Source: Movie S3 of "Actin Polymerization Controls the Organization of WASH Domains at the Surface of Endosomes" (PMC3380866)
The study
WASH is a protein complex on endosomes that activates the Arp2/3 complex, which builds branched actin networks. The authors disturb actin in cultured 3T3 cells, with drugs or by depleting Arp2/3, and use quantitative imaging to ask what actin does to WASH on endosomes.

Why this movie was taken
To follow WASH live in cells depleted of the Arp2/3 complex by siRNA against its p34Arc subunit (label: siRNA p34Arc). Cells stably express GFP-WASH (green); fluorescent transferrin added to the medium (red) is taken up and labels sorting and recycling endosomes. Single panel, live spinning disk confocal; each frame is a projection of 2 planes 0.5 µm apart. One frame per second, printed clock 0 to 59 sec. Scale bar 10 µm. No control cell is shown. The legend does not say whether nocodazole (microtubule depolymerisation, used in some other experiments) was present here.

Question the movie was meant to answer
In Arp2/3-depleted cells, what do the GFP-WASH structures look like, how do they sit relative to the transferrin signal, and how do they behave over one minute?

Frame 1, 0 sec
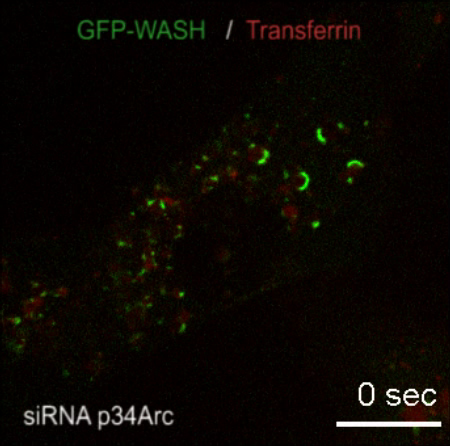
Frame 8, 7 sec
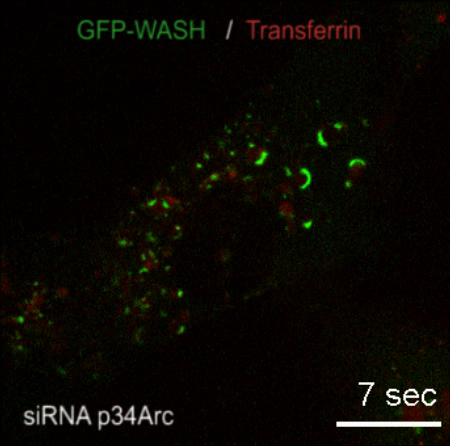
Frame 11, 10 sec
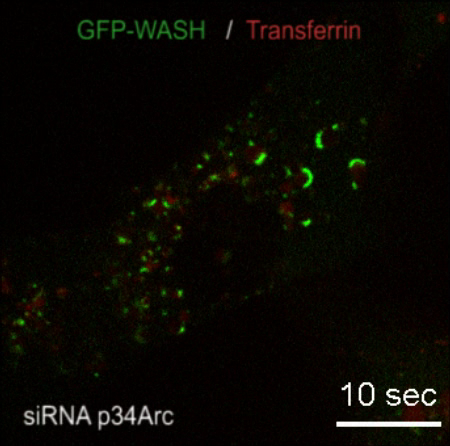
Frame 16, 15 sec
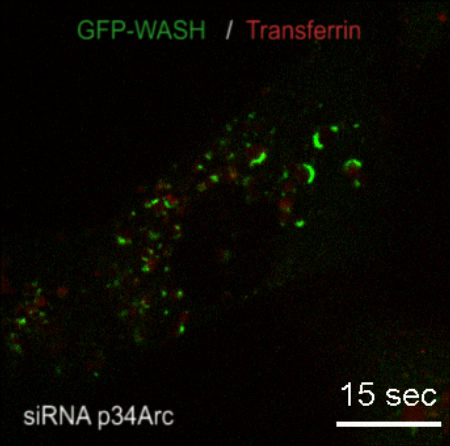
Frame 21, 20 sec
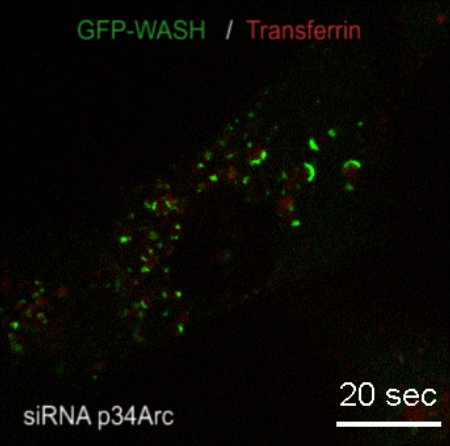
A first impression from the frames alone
Every large endosome pairs one dominant WASH arc with a small patch almost directly opposite. In the frames, each of the four large arcs starts with a dimmer WASH patch across the transferrin, and the upper arc and its partner stay about 2 µm apart and pivot together. The background explains one large domain, but not a repeated two-pole layout. Inference: if each pair shares one membrane, the second domain may be placed by curvature, membrane tension, a microtubule contact or slow exchange between poles, or held apart by something that does not need normal Arp2/3 levels. Tethered neighbouring endosomes are the main alternative.

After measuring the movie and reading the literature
Second WASH patch: two shared endosomes, two neighbours
In one Arp2/3-depleted cell, four of four big WASH arcs start with a smaller WASH spot roughly across from them, but the spot hugs the same endosome in only two of the four; in the other two it sits well off the rim, most likely on an adjoining vesicle, so a general two-pole layout is not shown.

WASH drives branched actin on endosomes; in cells short of Arp2/3 it forms large arcs. The first reader saw a smaller WASH patch across the transferrin from each of four arcs and asked whether something holds two domains at opposite poles.

The test for opposition does not support it. On 12 latrunculin-treated endosomes found automatically by transferrin and clear of overlay graphics, 5 carry a second WASH peak, at a mean of 139° against 120° by chance (p = 0.11); with all 18 detections the mean is 118.6° (p = 0.55). This is a different treatment and a small sample, so it is weak evidence either way. A membrane marker, which would settle whether each pair shares one endosome, was not imaged.

What is seen: 4 of 4 arcs in one cell start with a patch across the transferrin. In 2 of 4 the patch stays at the rim: upper, 0.13 µm outside at a median 170°; left, 0.11 µm at 162°. The upper pair keeps 2.08±0.09 µm while its axis turns about 30°. Against this, arc and patch angles about the transferrin centre did not move together step by step, so rigid co-rotation is not proven. In the other 2 of 4 the patch is 0.62 and 0.73 µm off the rim, and the right-hand one drifts from 160-170° to 81-100°, beside a separate dim transferrin body. Several strong transferrin bodies have no bright WASH near them.

Movie S6 contains one endosome with an arc adjoining a smaller one with WASH at its far end. So the reader's own alternative, neighbouring endosomes, produces this picture, at least in latrunculin-treated Rab5Q79L cells.

My reading is mixed: probable leftover domains on two endosomes, probable neighbours on two. Shared membrane and cause are inferred. A small transferrin spot beside the upper patch early on keeps that case open too.

The paper has the essentials. Fig. 5C, cropped from this movie, shows three pairs though its text mentions only crescents. Fig. 7B gives about two domains on the largest endosomes in latrunculin, and Fig. 8 shows domains fusing when they meet. Fig. 4 and S3 concern WASH amount. The nearest known paper is the source itself; what is left is angular position, which failed its one test, and a single docked pair. Searches found nothing on either.

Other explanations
Docked neighbours in all four, about 20%. For: S6 left, frames 11-24, looks just like this, far patch about 0.9-1.6 µm off the rim across a flat Rab5-bright contact; 1 clear case. Against: A and D patches at the rim.
Active placement at opposite poles, about 5%. For: A and D. Against: B and C off the rim, C's angle drifts, S4 test p = 0.11 with only 2 of 5 at 150° or more.
One cap or ring cut twice by the section, about 5% for A or D. For: two planes 0.5 µm apart. Against: stable, unequal patches.
Chance puncta: low for A and D, plausible for B.
Colour bleed: makes red under green (slope about 0.09), so red beneath a patch was not used as proof; cannot create green patches.

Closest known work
PMC3380866 (source, opened) is nearest: same cells and perturbation, domain number falls to about two in LatA, domains merge on contact. Left as new: only angular position and the far-side WASH on adjoining endosomes (1 clear case), both untested.
PMC8047104 (opened, passages): review, domains coalesce into one without actin; nothing on opposite poles in passages read.
PMC6028553 (opened, passages): WASH and HRS in adjacent separate subdomains; not WASH against WASH.
PMC9274145 (opened, passages): FAM21 along buds, split at fission; a possible reason for a nearby patch, with Arp2/3 present.
PMC4786876 (not opened, abstract): SNX27 subdomain needing FAM21.
Searches (titles and abstracts only) gave nothing on opposite placement.

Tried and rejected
A check Tf centres for A (jumped to neighbours). Red line profiles for Tf continuity (red mirrors green). Arc and patch angle correlation as a co-rotation test came out against it: r = 0.62 A (step-to-step -0.52), 0.31 B, -0.44 C, -0.50 D; centre-fit noise may explain this, but co-rotation about the Tf centre is not shown, and the pivot claim rests on the arc-to-patch axis alone. Hand-picked S4 rings (160, 130, 165°) replaced by automatic ones, since picking favoured wide angles; 6 of 18 automatic rings had overlay graphics and were dropped after their angles were seen. A check failed with a code error.

